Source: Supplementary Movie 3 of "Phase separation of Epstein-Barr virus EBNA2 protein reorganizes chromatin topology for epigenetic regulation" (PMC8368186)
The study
The authors express fluorescently tagged EBNA2, a viral nuclear protein that activates viral and host genes, in cultured human cells. They image its distribution in live cells and test which parts of the protein, and which treatments, affect that distribution.

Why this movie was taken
It is one of three movies with 1,6-hexanediol, a chemical widely used to probe liquid-liquid phase separation in cells, at 2, 5 or 10%; this one is 10%. The cells are HEK 293T transiently transfected with scFv-mNeonGreen-EBNA2; green is the tagged EBNA2, and no other marker is shown. Single panel, live confocal imaging. According to the methods, hexanediol was added during live imaging; the frames do not mark when. There is no printed clock and the frame interval is not stated; a related figure compares cells before and after 90 s in 10% hexanediol. Scale bar 5 µm.

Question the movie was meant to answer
Does the distribution of EBNA2 in the cell change over time with 10% 1,6-hexanediol, and if so, how?

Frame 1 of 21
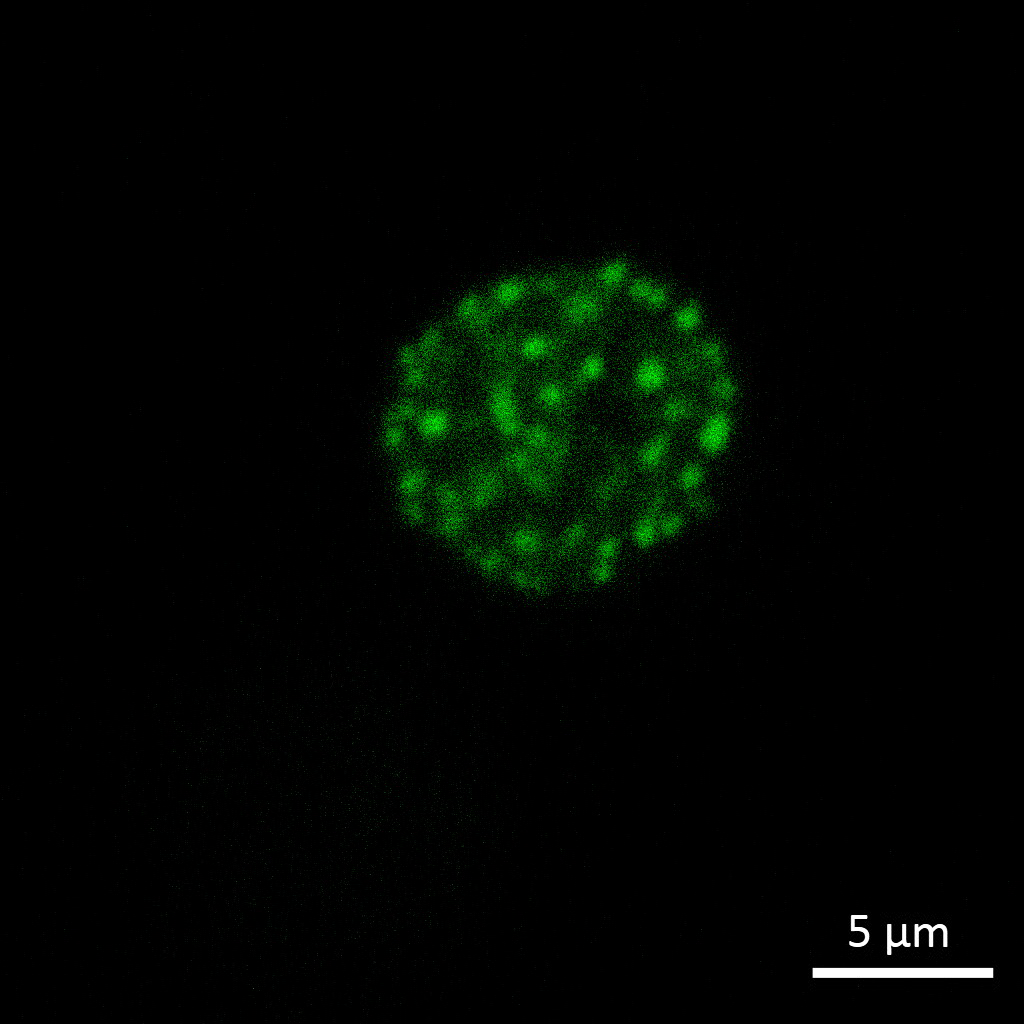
EBNA2 in this HEK 293T cell is concentrated in a few dozen nuclear foci, the state the hexanediol test is meant to challenge. In infected B cells, EBNA2 does not bind DNA directly. Host factors such as RBPJ and EBF1 bring it to enhancers and promoters, and its acidic activation domain recruits coactivators such as p300/CBP. Much of the protein is predicted to be disordered and proline-rich, so many weak contacts between molecules could gather it into condensates. 1,6-Hexanediol weakens such contacts, especially hydrophobic ones. Foci held together that way should release EBNA2 into the nucleoplasm, while tightly bound or aggregated protein should resist. At 10% the chemical can also damage membranes and alter chromatin, so dispersal would not by itself prove liquid behaviour.

Here, scFv-mNeonGreen-EBNA2 fills a nucleus about 9-10 µm across, with almost none visible in the cytoplasm. Most foci are rounded and roughly 0.4-0.7 µm wide at half their height, a few are elongated, and many line the nuclear edge. A dimmer pool between them suggests that molecules could exchange with the foci, though one frame cannot show it. EBNA2-poor gaps are possibly nucleoli or dense chromatin. The foci look intact, so hexanediol has probably not yet acted, and overexpression may have favoured their formation.

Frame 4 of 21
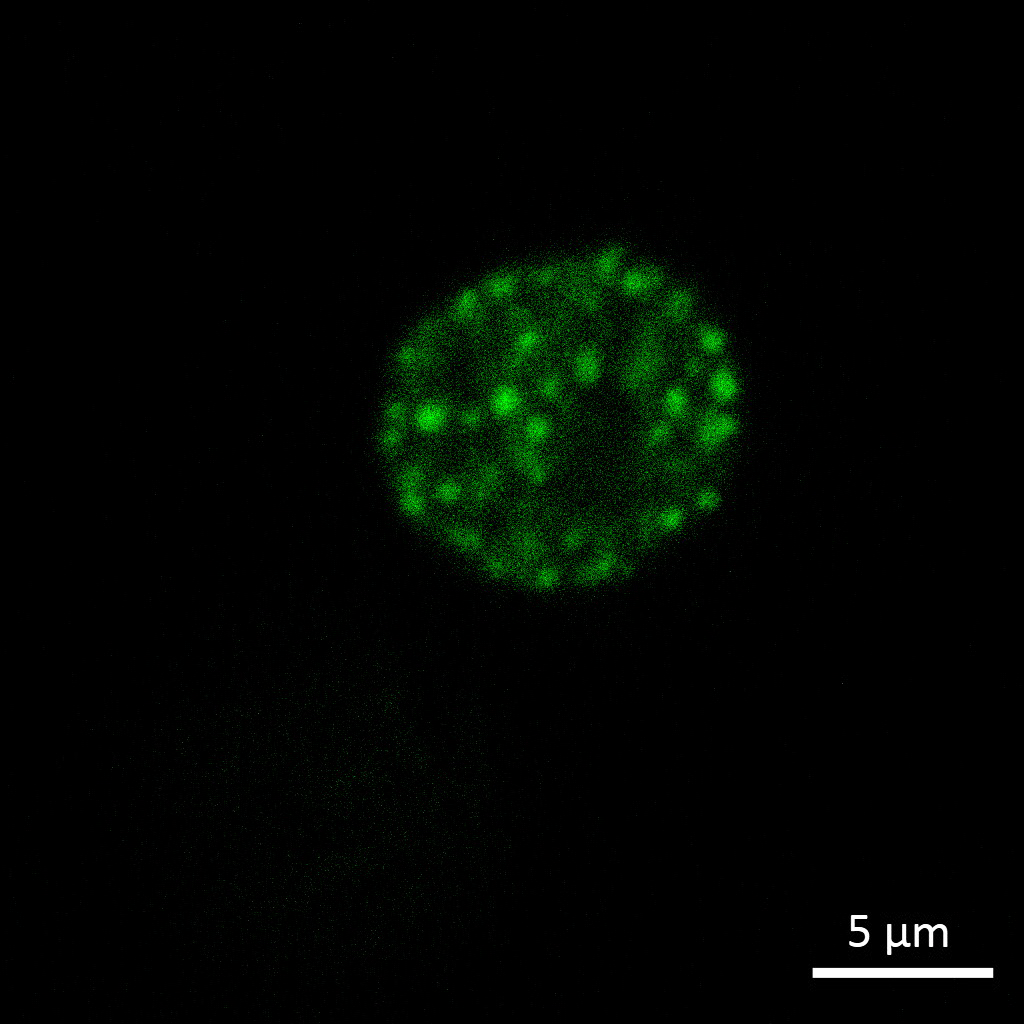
EBNA2 is still held in discrete nuclear foci, with no general release into the nucleoplasm, so hexanediol has either not reached the cell or not yet overcome the contacts that hold them. Losses and gains occur together. One bright round focus in the interior blurs into a broad faint patch between the second and third frames, and several near one side of the nucleus fade, while foci along another stretch of the nuclear edge become sharper. The EBNA2-poor central region, probably a nucleolus, widens over the same interval and the nuclear outline shifts slightly. This mixed pattern fits the nucleus moving through the thin optical section better than dissolution, which should weaken most foci together and raise the pool between them.

An elongated interior focus now appears compact and round. A liquid body could relax this way, but a different slice through the same structure would look alike. EBNA2 remains confined to the nucleus, giving no sign of leakage through the envelope.

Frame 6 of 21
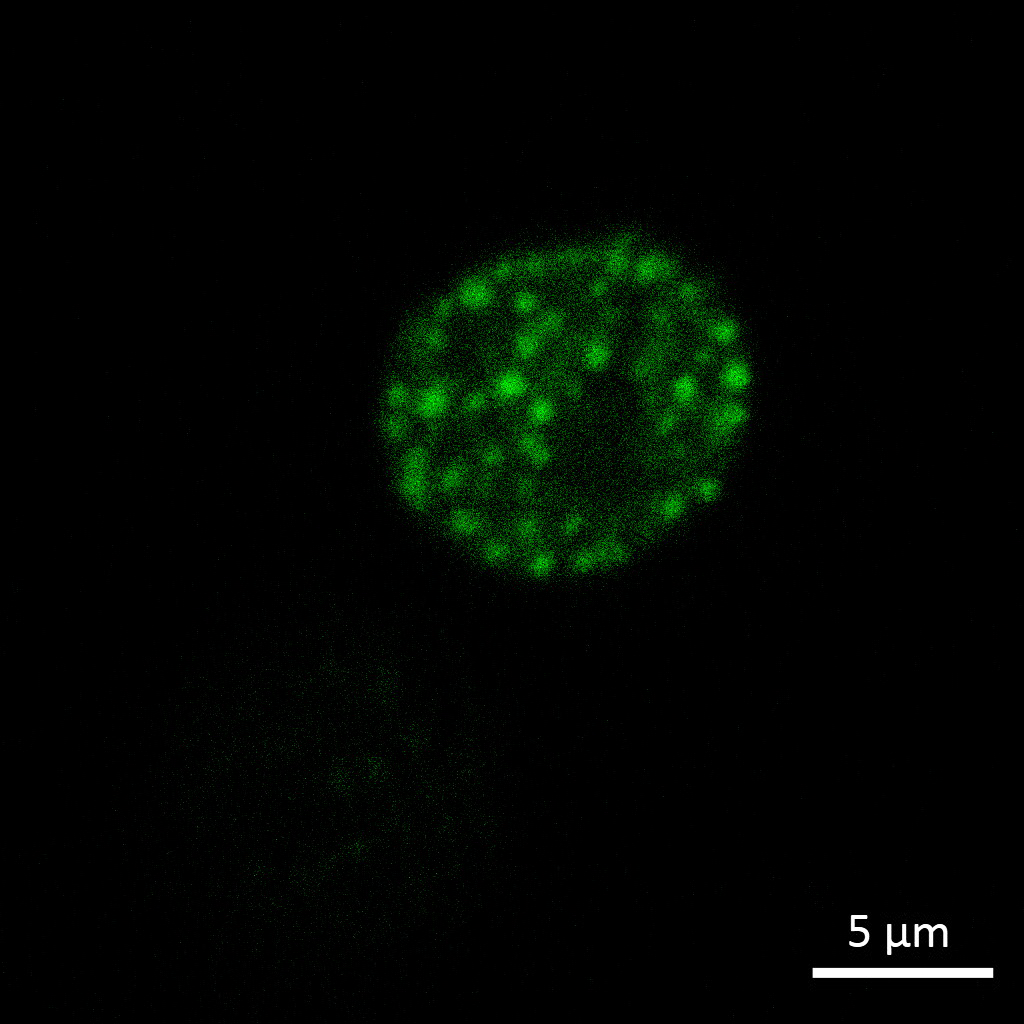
EBNA2 stays condensed in its foci, and the nucleus moves as a unit around them. Most of the larger foci can be followed individually. They shift together by about 0.3-0.5 µm and turn slightly, while keeping nearly the same neighbours, so the nuclear interior probably carries them along rather than each diffusing freely.

The smaller changes again go both ways. One focus at the nuclear edge fades beside another that persists, which argues against the two having fused. Elsewhere an interior focus spreads out and then resolves into two adjoining patches, while other small foci sharpen. Movement through the optical section explains this more simply than fission or dissolution. EBNA2 shows no clear rise in the nucleoplasm, and the probable nucleolus remains poor in it, so hexanediol has still produced no recognisable release. Without the addition time, this cannot yet be called resistance.

A neighbouring cell shows a very weak, slightly grainy signal, possibly low EBNA2 expression or a nucleus mostly out of focus.

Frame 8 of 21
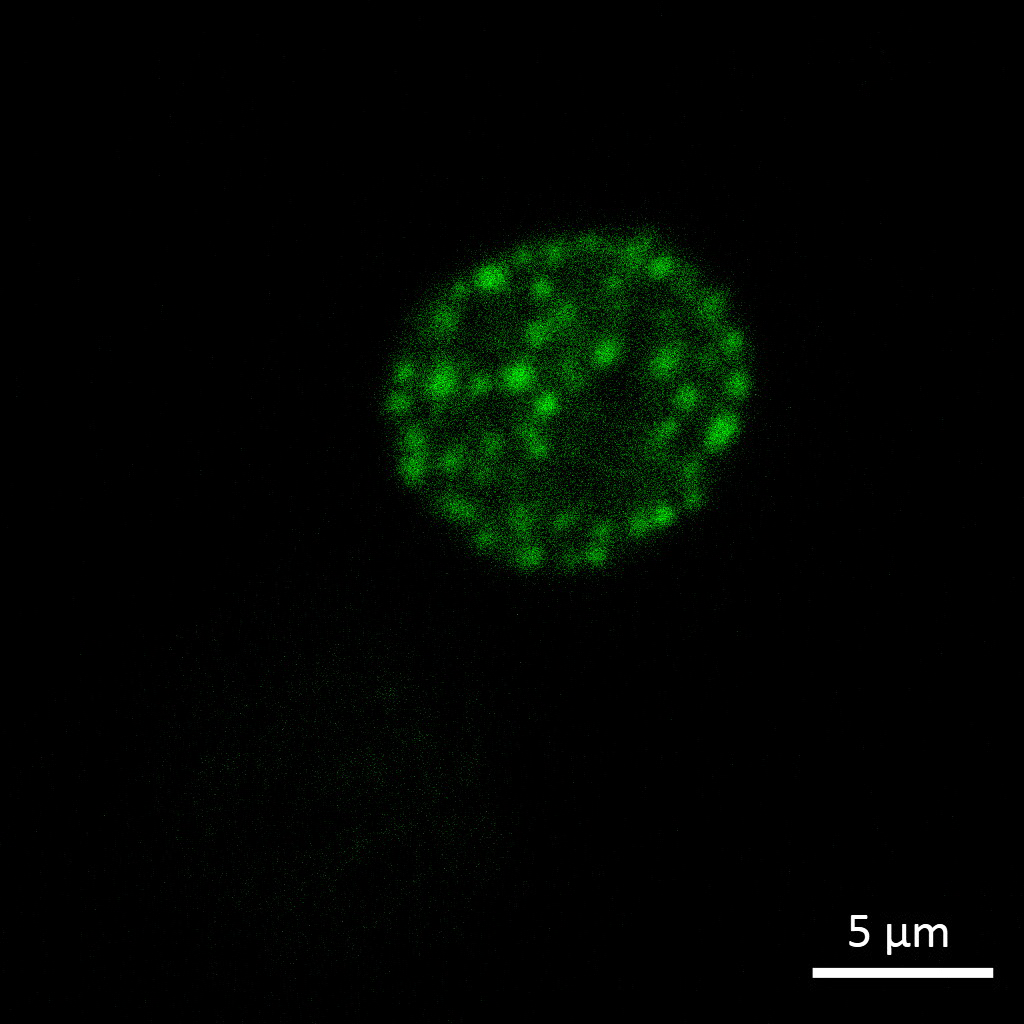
EBNA2 remains condensed, and the main movement is the nucleus turning as a whole. Foci on opposite sides of the nucleus move in opposite senses, amounting to roughly 6° of rotation, nearly all of it in the first step. The foci largely keep their spacing as they go, which suggests that they are embedded in, or confined by, the chromatin network. Nuclear rotation is common in cultured cells and need not be a response to hexanediol.

EBNA2 in one diffuse interior patch becomes more distinct, and an edge focus becomes compact and brighter while its neighbour above dims. The patch lies, relative to its neighbours, where a bright round focus blurred away between frames 2 and 3. The same body coming back into the optical section explains this better than new condensation. Foci are appearing as readily as they fade, the opposite of widespread dissolution. The nucleoplasmic pool shows no clear rise, and EBNA2 stays inside the nucleus.

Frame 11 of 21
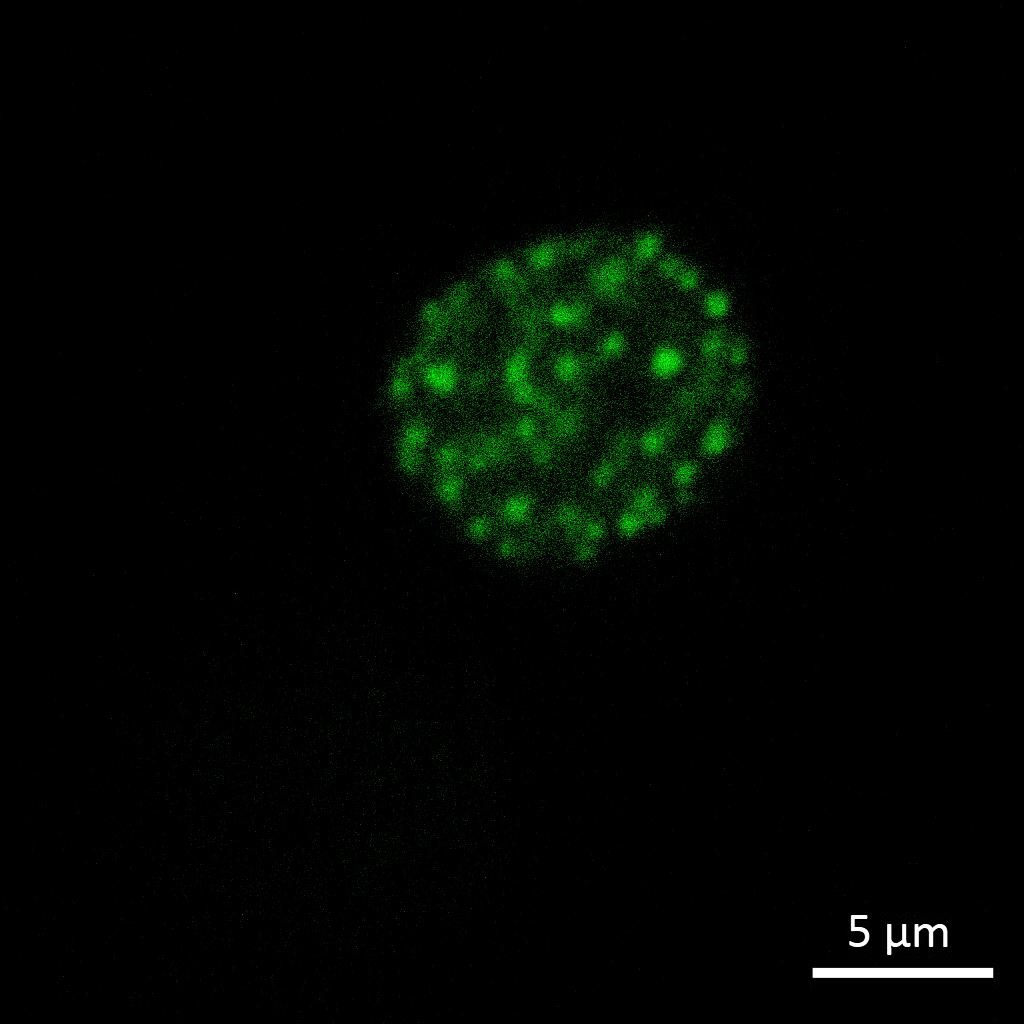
EBNA2 is still condensed in foci, and the nucleus now shows nearly the arrangement it had at the start, turned by roughly 10°. The diffuse patch becomes a distinct, bright round focus again, where one stood in frame 1. Two bright neighbouring foci give way to a curved, dimmer band, and an elongated interior focus lay at that same place in frame 1. EBNA2 is therefore not merging or being locally reorganised here. The optical section has probably moved through a stable set of foci and come most of the way back.

The neighbouring cell supports this: its weak signal brightened and became grainier up to frame 6 and has since faded again, as expected if focus passed through it and returned. The EBNA2-poor central region shrinks back for the same reason, so its changing size says little about the probable nucleolus itself. The persistence of the pattern through this excursion suggests that the foci are long-lived bodies held in place by chromatin or another scaffold. The pool between foci has not risen and the protein remains nuclear, so there is still no sign of release by hexanediol. That cannot be called resistance without the time of addition.

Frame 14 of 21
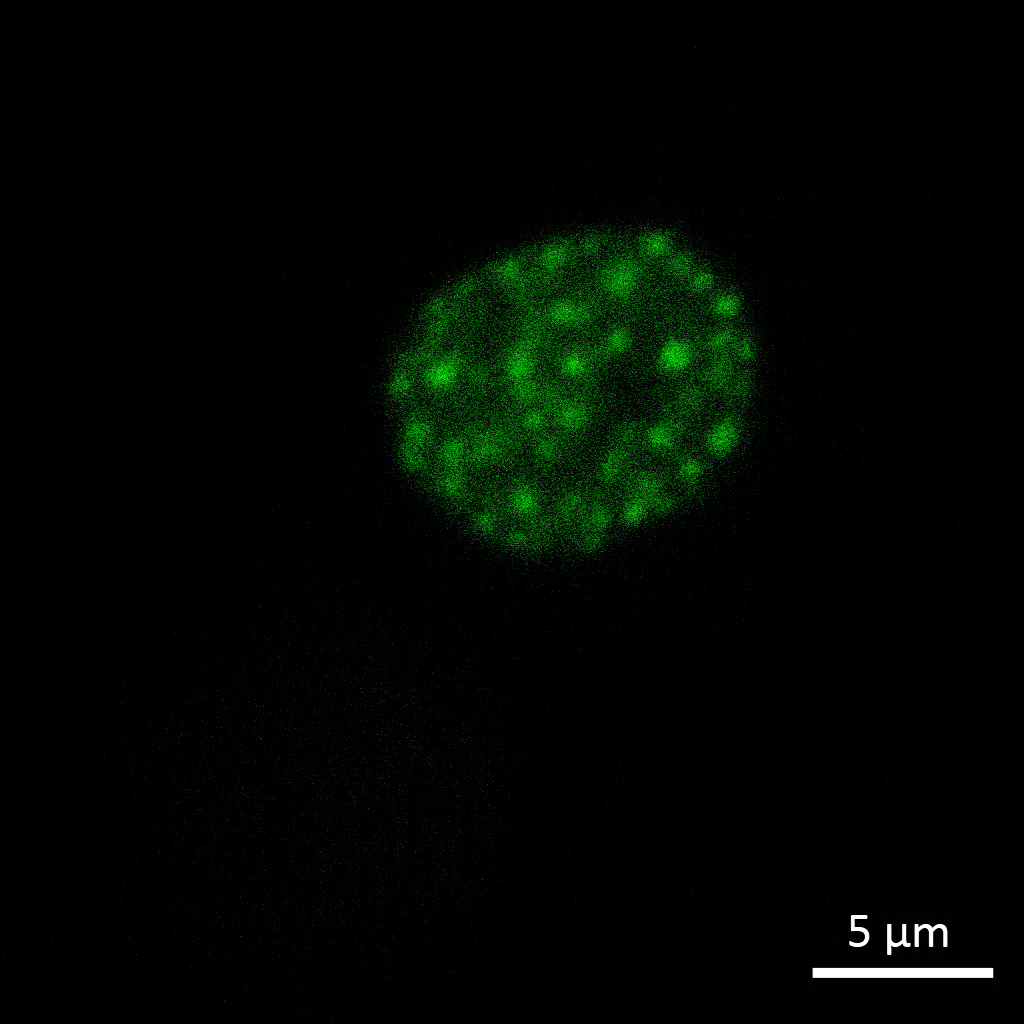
EBNA2 has probably begun to leave its foci for the nucleoplasm, the first change here that looks like a hexanediol effect. In frame 12 the foci are as distinct as before. In frame 13 they still look intact, but the pool between them has risen by nearly a tenth, beyond its earlier fluctuation. In frame 14 most foci weaken together, at the nuclear edge and in the interior, to about four fifths of their contrast, and the pool is by then more than a quarter brighter. Photobleaching would dim the foci without raising that pool. A focus shift could blur foci into their surroundings, but the earlier movement of the section swapped some foci for others without raising the pool.

The foci lose contrast largely in place, keeping their neighbours, as expected if weak contacts loosen and molecules escape rather than whole bodies moving or fusing. Release is partial: nearly all foci can still be recognised, and the brightest stand out most. EBNA2-poor interior regions remain, so the released protein is not evenly spread. EBNA2 stays nuclear, with no sign of envelope leakage.

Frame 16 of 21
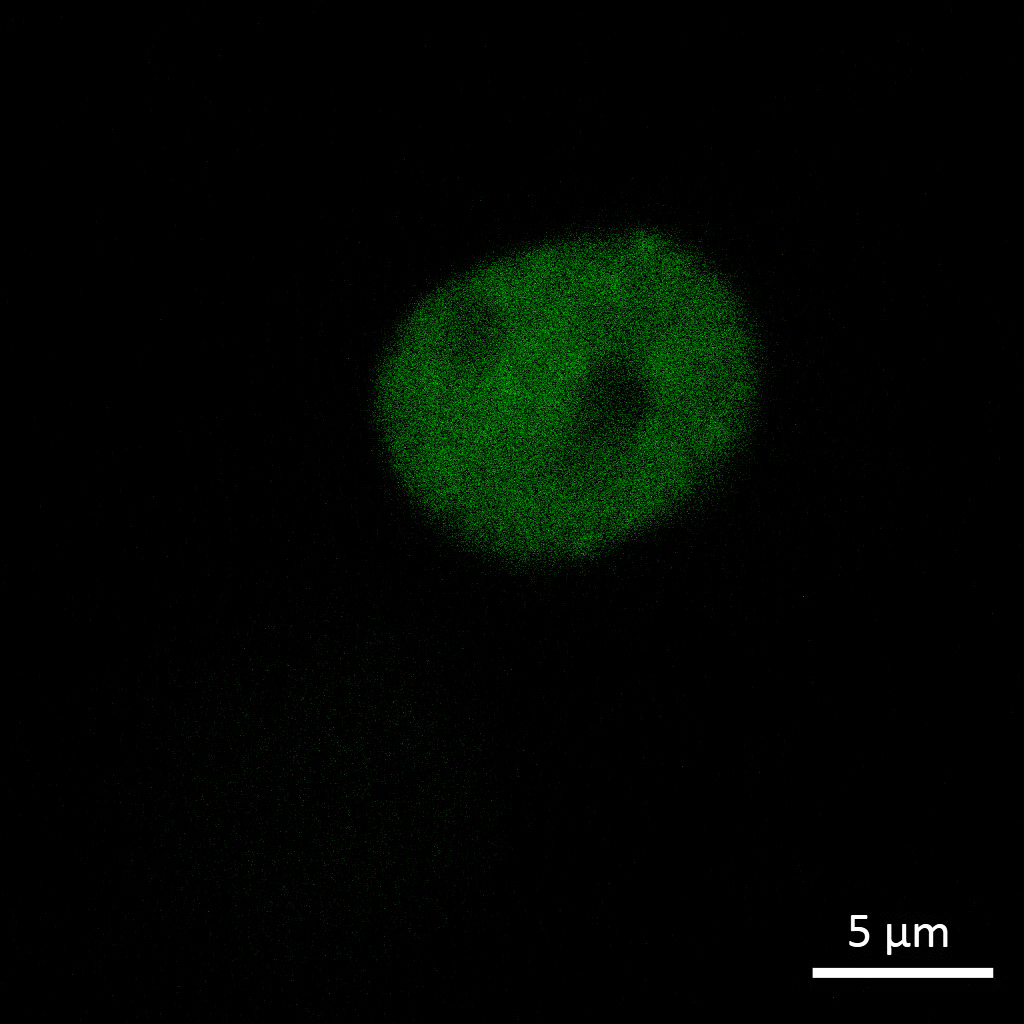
EBNA2 foci have now dissolved into the nucleoplasm, almost completely within two frames. By frame 15 foci of all sizes have lost about half or more of their contrast. The brightest remain visible in place, weaker, for that frame, then vanish too, leaving only faint traces at the nuclear edge. They do not visibly merge or drift together, and the pool between them brightens as they fade, so EBNA2 is being redistributed rather than bleached. The total nuclear signal in the section even rises slightly, perhaps because protein released above and below spreads into it. A focus shift is now unlikely, because the nuclear outline and internal gaps remain recognisable.

The brightest foci mainly outlast the others because they start brighter, with no clear resistant class. This abrupt collapse fits hexanediol disrupting weak, probably hydrophobic contacts, though damage to chromatin or partner proteins at 10% could contribute. In other human cells the same dose also dissolves foci of the coactivator Mediator (PMC7898662).

Released EBNA2 still avoids two interior regions, the central one matching the earlier gap, probably nucleoli. It also stays out of the cytoplasm, so the envelope still retains it. The nucleus looks slightly larger, possibly from swelling or simply from EBNA2 filling its edge.

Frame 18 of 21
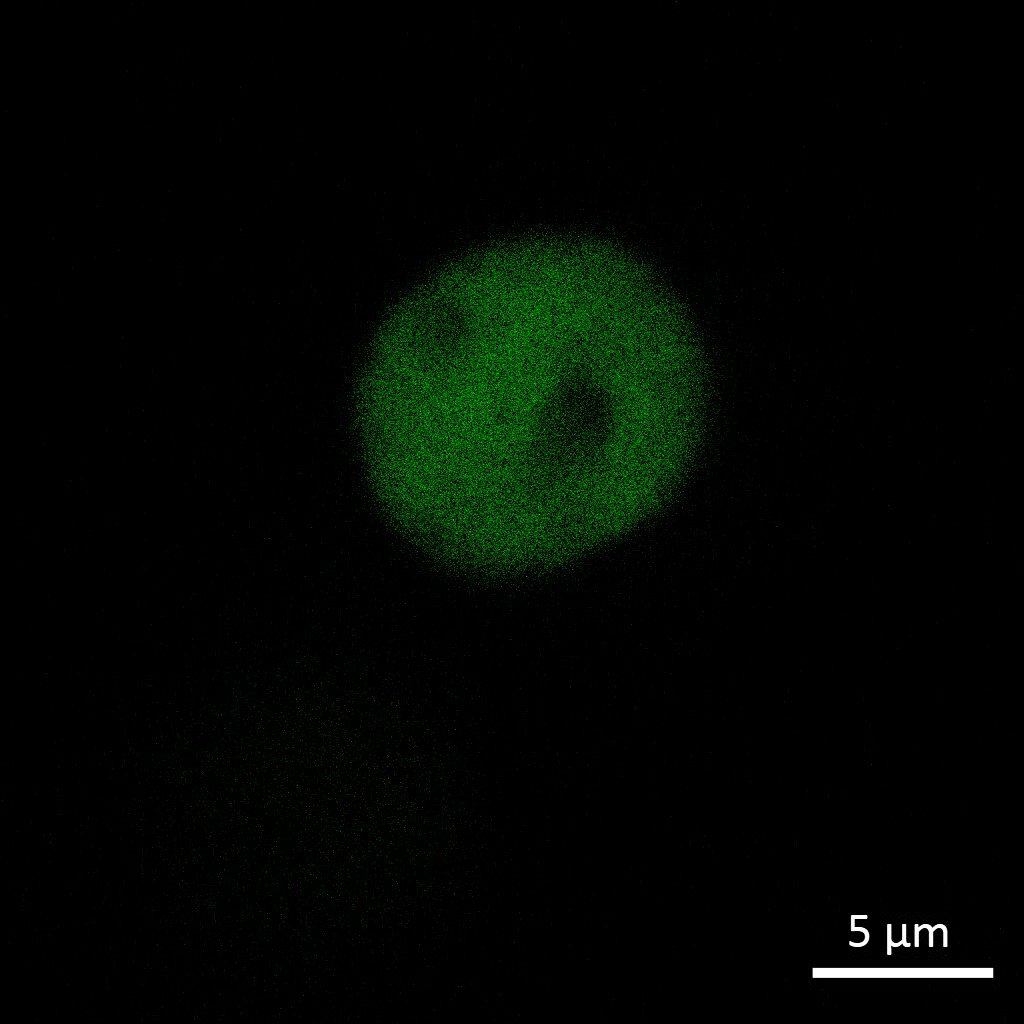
EBNA2 is now dispersed throughout the nucleoplasm. The last weak traces at the nuclear edge disappear by frame 17 and no focus re-forms, so dissolution appears complete at this resolution and stable so far. Clusters too small to resolve could remain. The released protein still avoids the same two probable nucleoli and does not visibly enter the cytoplasm. The nuclear boundary therefore still retains it, and these gaps have not lost their identity as the foci did.

The new change is in the nucleus itself. Mostly in the last step, it shifts by about 1 µm and becomes somewhat rounder, its long axis shortening from roughly 10.9 to 10.1 µm while the short axis stays near 9 µm. The neighbouring cell moves only about 0.2 µm, so this is not simply the whole field shifting. The nuclear area in the section falls by only about 4%, which argues against continued swelling. Loss of adhesion or cytoskeletal tension under 10% hexanediol could cause this, though tilting or movement through the section could too. Because it follows the dissolution, this rounding cannot have caused it.

